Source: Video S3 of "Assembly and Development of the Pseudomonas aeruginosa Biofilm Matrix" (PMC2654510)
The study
The authors grow biofilms of the bacterium Pseudomonas aeruginosa on a surface in flow chambers and use fluorescent stains and confocal microscopy to look at the cells, the Psl exopolysaccharide and the extracellular DNA at different stages of biofilm development.

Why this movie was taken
It is part of the live/dead staining of biofilms. It shows a microcolony in a 2-day-old biofilm of WFPA801, a strain in which Psl production is induced with arabinose to above normal levels. The biofilm was stained with the BacLight LIVE/DEAD kit: SYTO9 marks viable cells green, and propidium iodide marks cells with damaged membranes and extracellular DNA red. Only the green channel is shown here; Psl itself is not stained. Single panel, confocal microscope, 63x water objective. Images were taken every 10 s; the file has 8 frames. No clock or scale bar is visible, and the height of the imaged plane is not stated.

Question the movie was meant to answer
How are viable cells arranged in different parts of a microcolony, and does their position change over time?

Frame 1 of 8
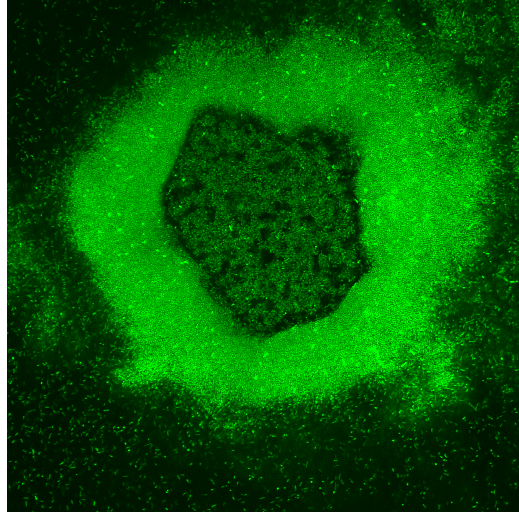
Pseudomonas aeruginosa has built a microcolony here whose viable cells are sorted into two zones: a dense wall and a sparsely populated centre. The SYTO9-stained wall cells are packed so tightly that single rods barely resolve, while the centre holds dimmer, looser cells with cell-sized and larger gaps between them. Around the colony, rods nestle against its frayed flanks and others lie scattered further out; one frame cannot say which are attached and which are swimming or drifting through the plane.

In such biofilms, cells secrete polysaccharides such as Psl that bind them to each other and to the surface. This strain, induced to overproduce Psl, should hold its neighbours especially firmly. In other P. aeruginosa biofilms, cells evacuate microcolony interiors during dispersal and leave central voids (PMC10746223); lysis of some cells, which releases DNA, and local matrix loss may help open such a space.

The wall's inner margin is abrupt and angular, whereas its outer margin frays into single cells. That sharp inner limit suggests a cohesive wall around a cavity that has lost much of its cells or matrix. Dead cells could also fill the gaps, since propidium iodide is not shown, and dimness could partly reflect poor stain or light penetration. The 10-second series will test whether central cells move while wall cells stay fixed.

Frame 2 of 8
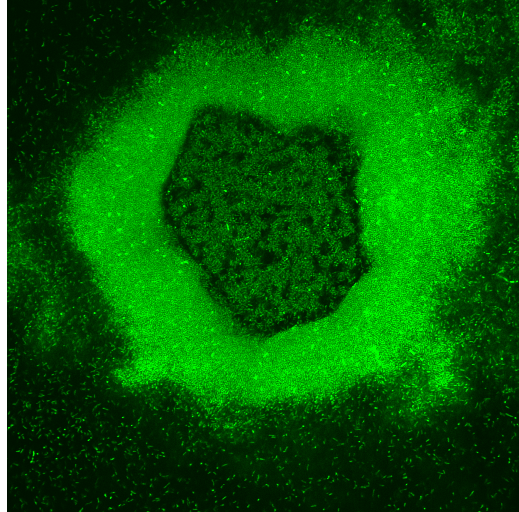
Over these 10 seconds, the wall cells stay locked in place while the viable cells of the centre rearrange almost completely around gaps that stay where they are. The wall's pattern is nearly identical to the previous frame, as expected if matrix binds neighbours into a rigid shell; Psl probably contributes, though it is not stained here.

In the centre, most of the fine pattern of dim rods is new. This is real displacement, since the brighter wall imaged in the same scans shows only slight, grainless noise. The larger gaps barely move, so the centre is neither a freely stirred fluid nor a fixed mass: mobile cells seem to work around places they do not enter. They may be swimming briefly with flagella or jostling by Brownian motion among remnants of matrix or dead cells; single dim rods cannot be followed across this interval.

Outside, two populations separate. Most rods in the open field away from the colony have been replaced, at similar density, so they are probably swimming or drifting through the plane. Rods nestled against the colony's flanks mostly keep their positions and are probably attached or embedded in its matrix.

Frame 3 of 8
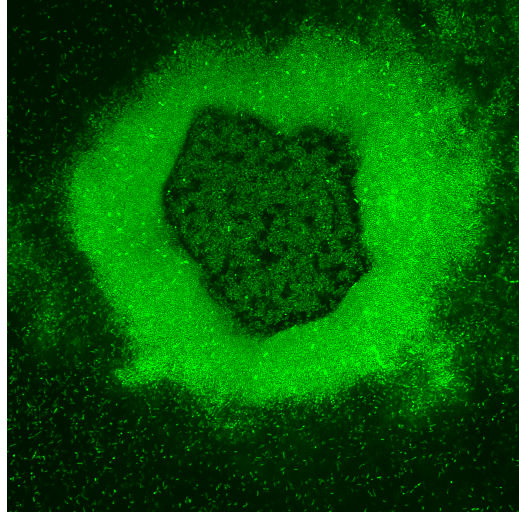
The central cells keep rearranging while the wall stays locked, now through a second 10-second interval, and the gaps among them hold their positions. Some gap outlines change, and two mid-cavity gaps now look joined, but hardly any gap area has fully filled or newly opened. Gaps between freely moving cells should come and go, so something probably keeps viable cells out of these places: dead cells, extracellular DNA or leftover matrix, none visible in this channel. Overall cell density in the cavity looks similar, and no break appears in the wall.

A bright rod at the wall's inner margin and bright clusters within the wall keep their positions, which argues against sideways drift of the colony. The wall and its frayed rim look slightly dimmer and finer in pattern, probably because the imaged plane shifted a little in depth, so small changes at the colony's edges should not be read as cell movement. The boundary therefore separates cells held by neighbours and matrix from cells freed to move, probably by local matrix loss. Flagellar swimming is plausible, but 10-second sampling cannot exclude passive jostling.

Outside, most open-field rods are replaced again, while many rods against the colony stay put.

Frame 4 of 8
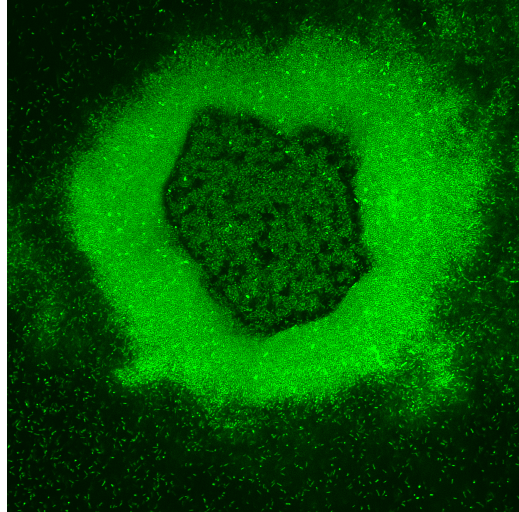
Wall cells stay locked for a third interval, and the central cells again rearrange around gaps that persist: several larger ones, including a connected pair near mid-cavity and others toward its sides, remain with little change.

Around them, the fine pattern of dim rods is largely replaced. A few bright cells appear, while others, including one beside the mid-cavity gaps, stay almost in place, so a minority of viable central cells are held or slow for at least 10 seconds.

P. aeruginosa swims in liquid at tens of micrometres per second, about 60 in straight runs and about 12 when it reverses often (PMC6759568), so freely swimming cells should erase such gaps within 10 seconds unless something excludes them. Dead cells, extracellular DNA or leftover matrix, all invisible in this channel, could occupy the gaps; alternatively, surviving matrix may tether cells around them. Loosened cells therefore probably move within a partly obstructed cavity. I see no break in the wall or clear loss of central cells.

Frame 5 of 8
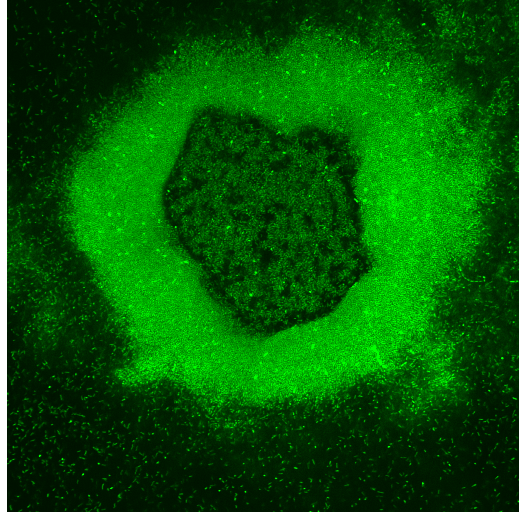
The central cells keep changing places locally while the wall holds for a fourth interval, and one cell that had seemed held has now gone. The bright rod beside the mid-cavity gaps is no longer there, although the adjoining gap remains; it probably moved away or out of the optical plane, so staying put for a few frames did not mean it was permanently tethered. Nearby, one small gap appears to have partly filled, while others toward the wall persist. This fits cells moving around obstacles or matrix remnants better than free swimming throughout the cavity.

A narrow cell-poor strip also persists along parts of the wall's inner face. Viable central cells seem separated from the packed wall there, perhaps by lost cells or by unstained matrix, dead cells or DNA.

Outside, a curved chain of end-to-end rods stays in place, suggesting anchorage, while some single rods nearby change. I see no wall breach or net emptying.

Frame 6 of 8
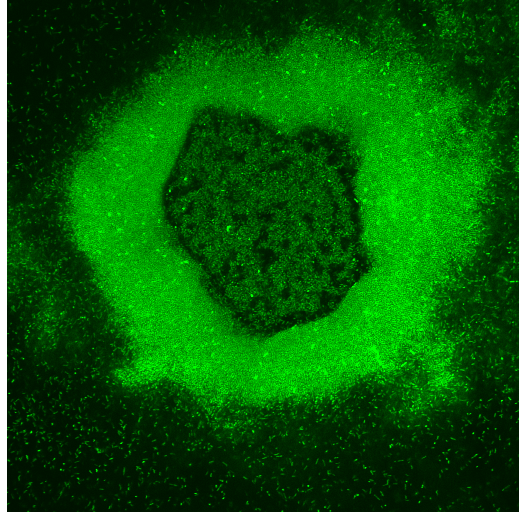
The viable central cells keep rearranging around gaps that shift shape rather than vanish, while the wall holds for a fifth interval. In mid-cavity the gap that lost its bright neighbour last time is still there and about a fifth larger. Toward the wall some small gaps are now clearer and others less so, yet cell density across the cavity looks much the same. Cells therefore seem to change places among fixed obstacles, probably matrix remnants or dead cells, which this channel cannot show. One bright cell off-centre stays put while most of its neighbours have changed, so mobility still differs among neighbours.

In the wall, bright cells and the bright streak near the outer edge keep their positions, as expected if matrix, probably including Psl, binds them together.

Outside, the curved chain beside the wall is fainter, but rods still lie along its line. The wall's rim brightens slightly at the same time, so the chain has probably moved a little out of the imaged plane and need not have come loose. In the open field away from the colony, most rods are again replaced.

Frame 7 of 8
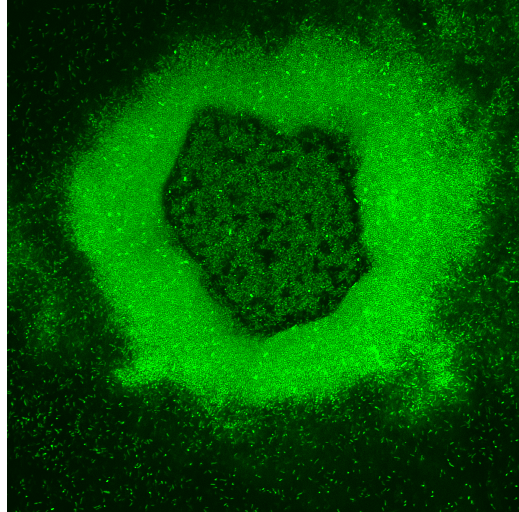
The rods outside remain split into a loose and a held population in this interval. In the open field away from the colony most rods have again been replaced after 10 seconds at similar density, as in earlier intervals, so they are probably swimming, or drifting with the medium, through the optical plane. Most rods embedded in the wall's projecting lobe and along its nearby flank keep their positions. The wall's pattern matches the last frame closely, so a focus shift is unlikely here, and even this exposed outgrowth appears held by cell-to-cell matrix, probably including Psl.

In the cavity, the fine pattern of rods is again largely replaced while the main mid-cavity gaps persist, one now more distinct. The off-centre bright cell remains near its place but looks smaller and dimmer, perhaps because it tilted. Central cells therefore move enough to change the pattern within 10 seconds yet stay out of the same gaps, consistent with crowding, leftover matrix or DNA limiting where they can go. The wall stays intact, with no sign of the cavity emptying.

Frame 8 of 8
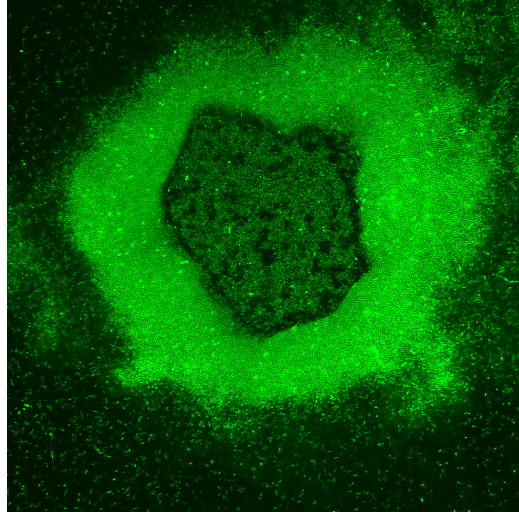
The central cells rearrange once more, and the main mid-cavity gaps are still open after 70 seconds. The largest of them looks rounder, as does a smaller one toward the wall, and some fainter gaps near the cavity's edge have partly filled, so the borders of these spaces are soft even though their positions hold. Soft remnants of matrix, DNA or dead cells, with mobile cells crowding around them, would fit this better than empty spaces open to swimming cells.

Bright cells lie in or beside the cell-poor strip at the wall's inner face. One is newly bright at a corner where bright cells have come and gone in earlier frames, so cells can probably enter the strip, although it stays the cavity's sparsest zone. Landmark cells deep in the wall remain fixed. The frayed outer rim looks brighter and coarser, but its pattern has returned toward that of the first frames, so this is probably a small shift of the imaged plane and no sign that the hold weakens outward. Open-field rods away from the colony have again been replaced.

Across about 70 seconds, viable cells thus form a held shell around a mobile centre with lasting gaps. In other P. aeruginosa work, cells leaving the interior create such voids (PMC10746223), but no breach or emptying occurs here, and Psl's role remains untested in this movie.

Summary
The P. aeruginosa microcolony consists of a dense shell of viable, SYTO9-stained cells around a cavity with sparser, dimmer viable cells. From 0 to 70 s, cells throughout the shell, including its frayed rim, kept their positions and its angular inner edge kept its shape. Such cohesion is expected if matrix binds neighbours together; Psl probably contributes, but it was not stained. In the cavity, most of the fine pattern of rods was replaced in every 10-second interval, yet at least a dozen gaps stayed in place: about 60% of the area that was gap at the start of the movie's span was still gap at its end, against 6% expected by chance. A minority of bright central cells, one of them off-centre, stayed near their places. Central cells are therefore mobile but kept out of particular spots, probably by matrix, dead cells or DNA. Outside, most rods in the open field were replaced in every interval, so they were probably swimming or drifting, while most rods against the colony's right flank and outgrowths held still. In other P. aeruginosa work, cells evacuate microcolony interiors during dispersal and leave voids (PMC10746223). Here the wall did not open and the cavity did not visibly empty.

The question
The movie answers the arrangement part clearly for this plane: viable cells are packed in the wall and sparse in the centre, with scattered rods outside (all frames). It also shows that position changes with place: wall cells stay put, while central cells and open-field rods rearrange in every interval (frames 1 to 8). The change in the centre is far larger than the noise in the wall imaged in the same scans, and fixed wall landmarks rule out sideways drift. A small shift in the imaged plane around frame 3, reversed by frame 8, explains slight changes at the rim. How central cells move is not settled: single rods cannot be followed across 10 seconds, so swimming, jostling and movement out of the plane cannot be separated. In the study's companion movie of wild-type PAO1, cells likewise shift in a centre with weaker Psl signal while cells in the Psl-rich wall stay put, which supports loss of binding matrix in the centre. One plane without the propidium iodide channel still leaves the gaps' contents and Psl's role here untested.

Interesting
1. Gaps outlast the cells around them: the rods change within 10 seconds, but the gaps keep their places for 70. Soft matrix, DNA or dead cells may exclude viable cells there. I am confident that gaps persist, but not about the cause. Imaging propidium iodide and a Psl-binding lectin together, then adding DNase, would test this.

2. A narrow cell-poor strip lines the wall's sharp inner face, with clearly less signal than the cavity beyond it in all frames. It could mark an abrupt limit of matrix breakdown, or a layer of dead cells or DNA. The strip is clear; its meaning is a guess. Optical sections with both channels, and imaging over hours to see whether the edge moves outward, would help.

3. Rods outside fall into loose and held groups although Psl is overproduced: most open-field rods are replaced every 10 seconds, while about three-quarters of those along one flank stay. The loose ones may make less Psl, may have left the colony or may come from the medium. I am confident that they move, but not of their origin. Faster imaging with the flow stopped, flagellar mutants and single-cell Psl reporters would distinguish these possibilities.

